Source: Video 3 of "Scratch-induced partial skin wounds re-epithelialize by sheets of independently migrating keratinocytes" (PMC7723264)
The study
The authors make shallow scratch wounds with a needle in the back skin of living, anaesthetised mice and use intravital microscopy to follow individual keratinocytes during repair. These wounds leave structures such as hair follicles intact.

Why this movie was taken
To look at keratinocytes around a hair follicle 200–400 µm from a scratch wound. The mouse carries the Fucci2 cell cycle reporter, which labels nuclei: magenta (mCherry-hCdt1) marks cells in G1, green (mVenus-hGem) marks cells in S/G2. Yellow dots and lines are tracks of individual cells. Single panel. Imaging is from 16 h after wounding; the methods give one image every 30 min, but no clock is printed. Scale bar 50 µm. The caption says an asterisk marks the hair follicle, but none is visible in the first and last frames, so it is unsure which of the bright whitish structures is meant. The wound's direction is not labelled.

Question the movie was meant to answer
What do the tracked keratinocytes do in the area around a hair follicle, and how do their paths relate to it?

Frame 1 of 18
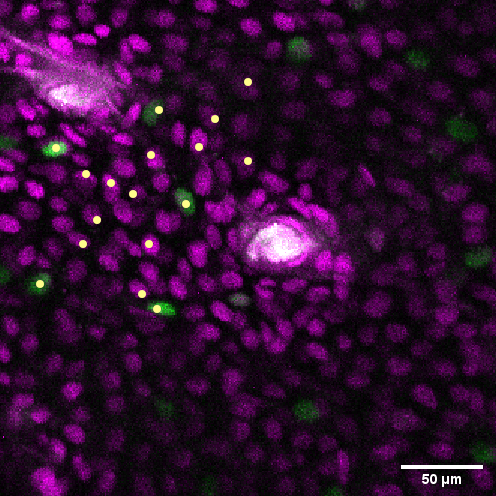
This is living mouse epidermis, a sheet of keratinocytes pierced by hair follicles whose outer epithelium is continuous with it. Normally, basal keratinocytes divide to replace cells that differentiate and leave upward. After wounding, work in skin shows that cells well behind the edge can also migrate and that follicles can contribute cells. Here the needle spared the follicles, so the tracks can test whether keratinocytes 200–400 µm away move together, and whether a follicle supplies, obstructs or diverts them.

At about 16 h after wounding, the sheet looks continuous. Most visible nuclei carry hCdt1, placing these cells in G1 (or a resting G0-like state), while scattered hGem-positive cells are in S/G2, with no obvious proliferative ring around a follicle. Two structures bright in both channels are probably follicle openings, their signal largely hair or keratin autofluorescence. Around the more central one, nuclei pack closely and several curve along its rim, as expected of follicle epithelium. The 17 marked cells lie mostly between the two structures, and about five are in S/G2, so tracking covers both cell cycle states. Some nuclei there are elongated, which could reflect migration, crowding or tissue tension. A single frame cannot show movement or reveal the wound's direction.

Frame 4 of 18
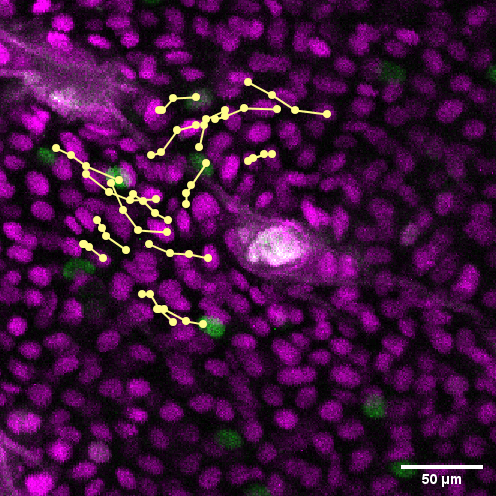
The keratinocytes are migrating as a sheet past a follicle that stays anchored. Over about 1.5 h the tracked cells advance roughly 15–50 µm in broadly the same direction while the central follicle hardly shifts, so tissue drift cannot explain the motion. Untracked hGem-positive nuclei on both sides of the follicle travel the same way, so the flow extends beyond the chosen cells, and S/G2 cells keep pace with G1 neighbours. The wound probably lies ahead.

Paths already diverge upstream of the follicle. Some cells veer to one side, including an S/G2 cell that moves almost across the flow, while others angle toward the opposite flank or still head at the follicle. Anchorage in the dermis probably makes it an obstacle, with neighbours transmitting the deflection through cell–cell junctions.

One S/G2 cell's track ends as its hGem signal fades; division or leaving the focal plane are both possible. The more uniform hCdt1 signal probably reflects focus.

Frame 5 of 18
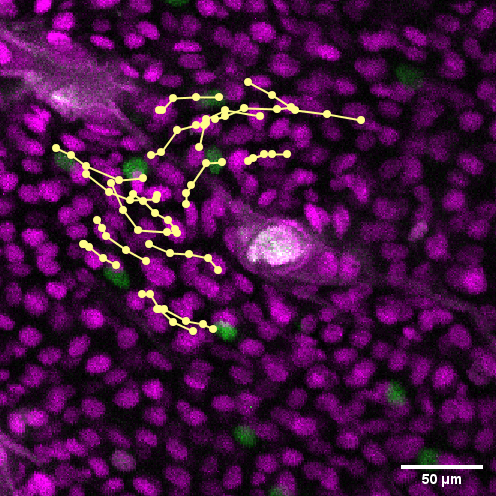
The keratinocyte stream is now splitting around the follicle, and tracked cells slow just upstream of it. The S/G2 cell that had been crossing the flow turns sharply and runs along one flank, while a G1 cell heading at the follicle bends toward the other. In this 30 min interval, cells on the first flank that are well clear of the follicle cover up to about 20 µm, but three G1 cells upstream manage only about 2–7 µm, two of them ending almost together. This fits an anchored obstacle: probably cells behind keep arriving, neighbours jam, and the easier route is sideways.

Farther on, hGem-positive cells on the two sides move forward and slightly inward. That might mean the streams rejoin beyond the follicle, or simply that both sides converge on a wound ahead. The follicle itself stays put, and no tracked cell is seen leaving it, so for now it diverts cells rather than supplying them.

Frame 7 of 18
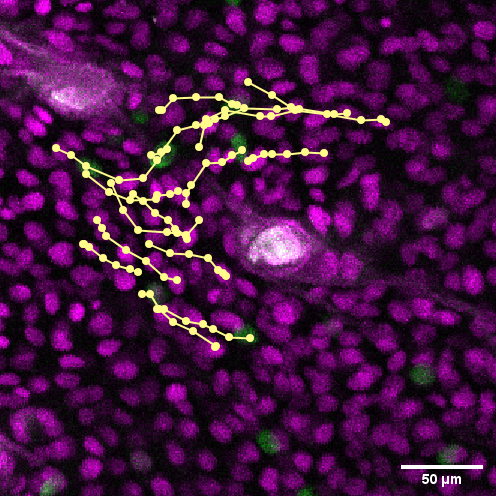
Keratinocytes held up behind the follicle are now being sorted onto its two flanks. Two G1 cells whose paths had met upstream part: over the last 30 min one swings about 12 µm toward the first flank, while the other barely moves. An S/G2 cell that had been heading toward the follicle also veers to that flank, covering about 14 then 9 µm. On the first flank, a G1 cell advances steadily at about 11–12 µm per 30 min and is now past the follicle's centre. An S/G2 cell does about the same on the opposite flank, whereas the G1 cell nearest the follicle on that side creeps only about 6 µm in the hour.

Rim nuclei stay almost fixed, supporting an anchored follicle epithelium around which the sheet shears. Flow is uneven, as the leading tracked cell and one opposite-flank G1 cell slow well away from the follicle. Neighbour-to-neighbour pulling and crowding could explain that. Downstream hGem-positive cells still angle inward, but no tracked streams have rejoined.

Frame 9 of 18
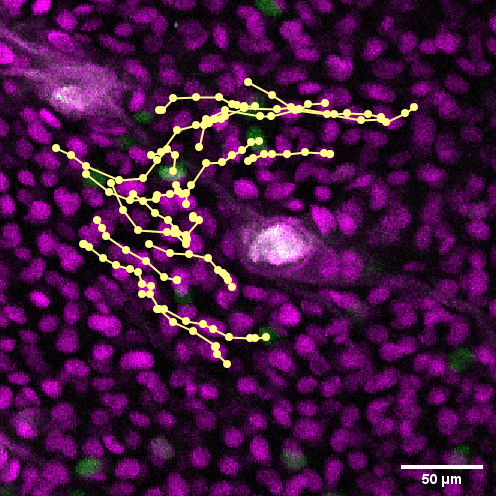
The keratinocytes directly upstream of the follicle are caught where the stream divides, while cells to either side keep moving. Over this hour three leading tracked cells on the first flank cover about 16–20 µm, and several distant untracked hGem-positive cells move about 15–29 µm. Most of the crowded G1 cells upstream shift only a few micrometres, but one of them steps back about 11 µm in the last 30 min, away from the follicle. The S/G2 cell described earlier as veering to the first flank also doubles back, moving about 10 µm across the flow in the last 30 min, so its sorting was not settled. Neighbours pulling toward opposite flanks probably give cells here no stable direction.

On the opposite flank, one upstream G1 cell turns around the group, the S/G2 cell speeds up again after a pause, and the G1 cell nearest the follicle still creeps along its edge. The first-flank G1 cell past the follicle's centre has almost stopped, so clearing the widest part does not guarantee fast passage. No tracked streams have rejoined.

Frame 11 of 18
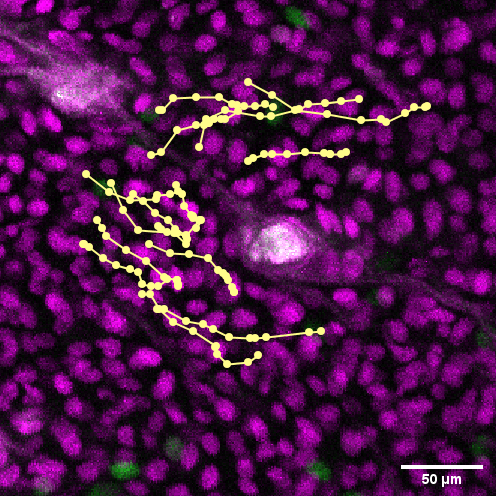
The keratinocyte sheet slows sharply in the second half of this hour, even as cells on the opposite flank pass the follicle and curve inward beyond it. The S/G2 cell there moves about 26 then 7 µm and clears the follicle's centre. That first step is large enough that a linking error is possible, but the G1 cell that had been veering outward also turns forward and inward, covering about 13 then 8 µm. Several untracked hGem-positive cells on that flank drop from about 10–12 to 5–6 µm per 30 min, and G1 nuclei on both sides now shift only a few micrometres. Slowing shared this widely fits mechanically coupled cells, or a weakening common cue. One first-flank G1 cell keeps its pace.

Upstream of the follicle, the G1 cell that had stepped back retreats about 10 µm more, and the one hugging the follicle's edge advances only about 4 µm.

The S/G2 cell that doubled back spreads its hGem over a larger, rounded area, then loses it within 30 min as its track ends. Nuclear envelope breakdown followed by APC/C-driven hGem degradation (PMC10958192) would give this sequence, so the cell probably divides here, though no daughters are identifiable. A second tracked S/G2 cell, on the first flank, loses its signal between images without such a stage, so its fate is open.

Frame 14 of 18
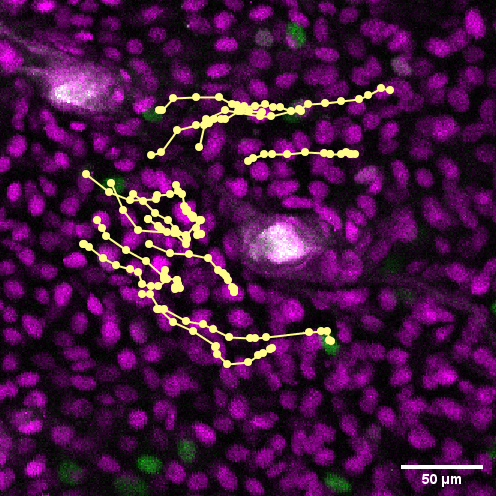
The keratinocyte stream stays slow across the region, not just upstream of the follicle. Over this 1.5 h several untracked hGem-positive cells on the flanks move only about 8–18 µm, against about 15–29 µm in one earlier hour, and two just beyond the follicle move only about 4–5 µm, so its far side is sheltered from the flow as well. Easing tension or fading wound guidance could explain the slowing, as could prolonged anaesthesia or imaging; the wound is out of view. The clearest progress is on the first flank, where one G1 cell covers about 20 µm, an S/G2 cell about 19 µm and a second G1 cell about 15 µm. Another G1 cell closer to the follicle gains only about 6 µm.

Upstream, one G1 cell backs up about 7 µm, another about 5 µm, and the edge-hugging cell stalls, so the follicle still holds cells up.

On the opposite flank, the G1 cell keeps curving inward, about 10 µm, but the S/G2 cell turns outward about 7 µm. That weakens the idea that this stream is steadily closing beyond the follicle. The leading tracked cell can no longer be followed, and no tracked streams have rejoined.

An untracked first-flank nucleus gains hGem while its hCdt1 falls to about half, among neighbours that stay in focus, so it is probably entering S phase. An opposite-flank cell that began the same switch hours earlier is now mainly hGem-positive and has kept travelling with the sheet.

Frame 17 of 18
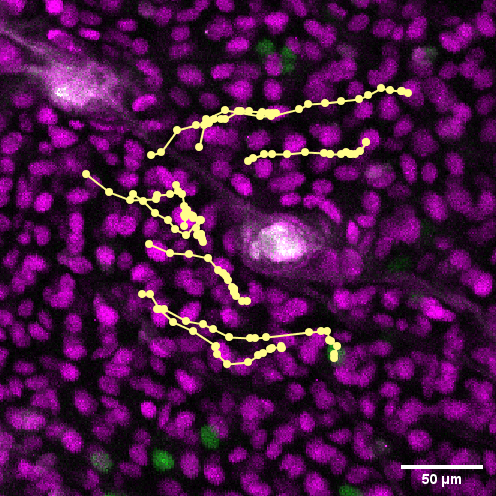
The keratinocytes are still working their way round the follicle at the reduced pace, and two tracked cells turn outward once past it instead of closing in beyond it. On the first flank, the G1 cell past the follicle turns outward, about 10 µm in all, then pauses, while the outer one gains about 11 µm, mainly forward. On the opposite flank, the S/G2 cell moves about 11 µm, mostly outward, and the inward-curving G1 cell slows to about 5 µm. These are individual turns, as some untracked cells on that flank still move inward. The edge-hugging cell slips free, about 10 µm, so the hold-up there was temporary.

Upstream, a G1 cell slides about 10 µm across the flow before its track ends, and its neighbours only shuffle. Untracked hGem-positive cells on the flanks move about 10–21 µm in this 1.5 h, far less than the 44–65 µm that several covered in the first 1.5 h, and those just beyond the follicle only about 4–6 µm, so the region-wide slowdown persists.

The first-flank cell gaining hGem completes the switch as its hCdt1 fades, supporting S-phase entry. Three other S/G2 cells, one tracked on the first flank and two untracked upstream, each show hGem spreading into a larger, dimmer disc and then vanishing within 30 min. Neighbouring nuclei stay visible, so mitosis is more likely than a focus shift, though daughters cannot be followed.

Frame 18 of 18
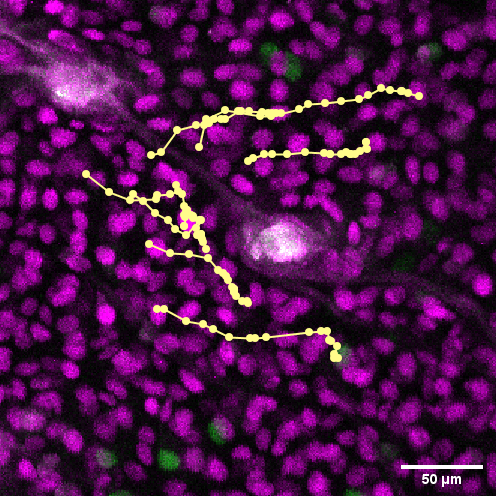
The keratinocytes end the movie, about 8.5 h after it began, creeping forward around a follicle that remains fixed. Untracked hGem-positive cells on both sides still advance together, but only about 3–7 µm in 30 min. This supports a real slowing of the stream since the early hours, though I cannot tell fading wound guidance from imaging stress.

Upstream, a G1 cell stalled for hours shifts about 5 µm toward the opposite flank, nearing the route the edge-hugging cell took. That cell has almost stopped again. On the first flank, the outer G1 cell gains about 7 µm, while the one past the follicle edges back inward about 4 µm, so its outward turn was not sustained. The inward-curving G1 track on the opposite flank has ended.

Overall, the follicle divides the collective flow and holds up cells directly upstream of it. No tracked cell emerged from it, and no tracked streams rejoined, although untracked follicle cells could still contribute.

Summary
After a scratch, keratinocytes well behind the wound can move as a connected sheet, with junctions passing pulls and pushes between neighbours. Follicle epithelium is continuous with this sheet but anchored in the dermis. At 16 h most visible nuclei carry hCdt1, with scattered S/G2 cells among them. From 16 to 18 h G1 and S/G2 cells stream the same way, presumably toward the wound; the fastest tracked cell covers about 70 µm while the follicle stays put. By 18 h the stream parts around it. Between 18 and 20 h flank cells keep going, but G1 cells directly upstream crowd, shuffle and sometimes back up, one by about 11 µm in 30 min. The cell hugging the follicle edge made about 46 µm by 18 h, then only about 17 µm until 22.5 h, before slipping free by about 10 µm. Movement drops across the region by about 21 h, and by 24.5 h forward steps are small. Meanwhile some cells gain hGem as hCdt1 fades, and several S/G2 cells show a diffuse hGem stage before losing the signal, as expected of mitosis. Seven of 17 tracks remain, so late track readings rest on few cells.

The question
The tracked keratinocytes migrate collectively and go around the follicle. Cells to either side pass along its flanks, while those heading straight at it slow, turn sideways or stall. Frame 5 shows the split, frame 9 the contrast between moving flanks and stuck upstream cells, and frames 14 and 18 its persistence. No tracked stream rejoins beyond the follicle, and no tracked cell emerges from it. The movie answers the descriptive question clearly. It only partly shows that the follicle causes the diversion, because there is no follicle-free comparison and the wound is out of view. It cannot exclude a follicle contribution, since follicle cells were not tracked.

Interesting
1. G1 cells upstream stay nearly trapped for hours, and some drift backward. Opposing pulls or compression at the dividing point could do this. The stalling is clear, the mechanics a guess. Laser cuts of junctions there and on the flanks would compare tension; similar tracking without a follicle would test the obstacle idea.

2. S/G2 cells travel with G1 neighbours. One opposite-flank cell gains hGem and loses hCdt1 while moving about 55 µm between 18 and 24 h, so migration does not seem to require cell cycle arrest. At least four S/G2 cells then show hGem spreading through an enlarged cell and vanishing within 30 min, probably mitosis. I am confident about shared movement, fairly confident about S-phase entry and mitosis, but no daughters were followed. EdU labelling after imaging and a chromatin label to reveal daughters would test this. In mouse tail wounds a non-proliferating leading edge lies ahead of a proliferative zone (PMC5339881); these cells, 200–400 µm back, may belong to the latter.

3. The stream slows between 16 and 24.5 h: hGem-positive cells on the flanks cover about 44–65 µm in the first 1.5 h but about 10–21 µm in the 1.5 h before 24 h. Fading wound guidance, relieved tension, or anaesthesia and imaging stress could explain it. I am confident of the slowing and unsure of its cause. Imaging other mice for the first time at 24 h, plus unwounded controls, would separate these.

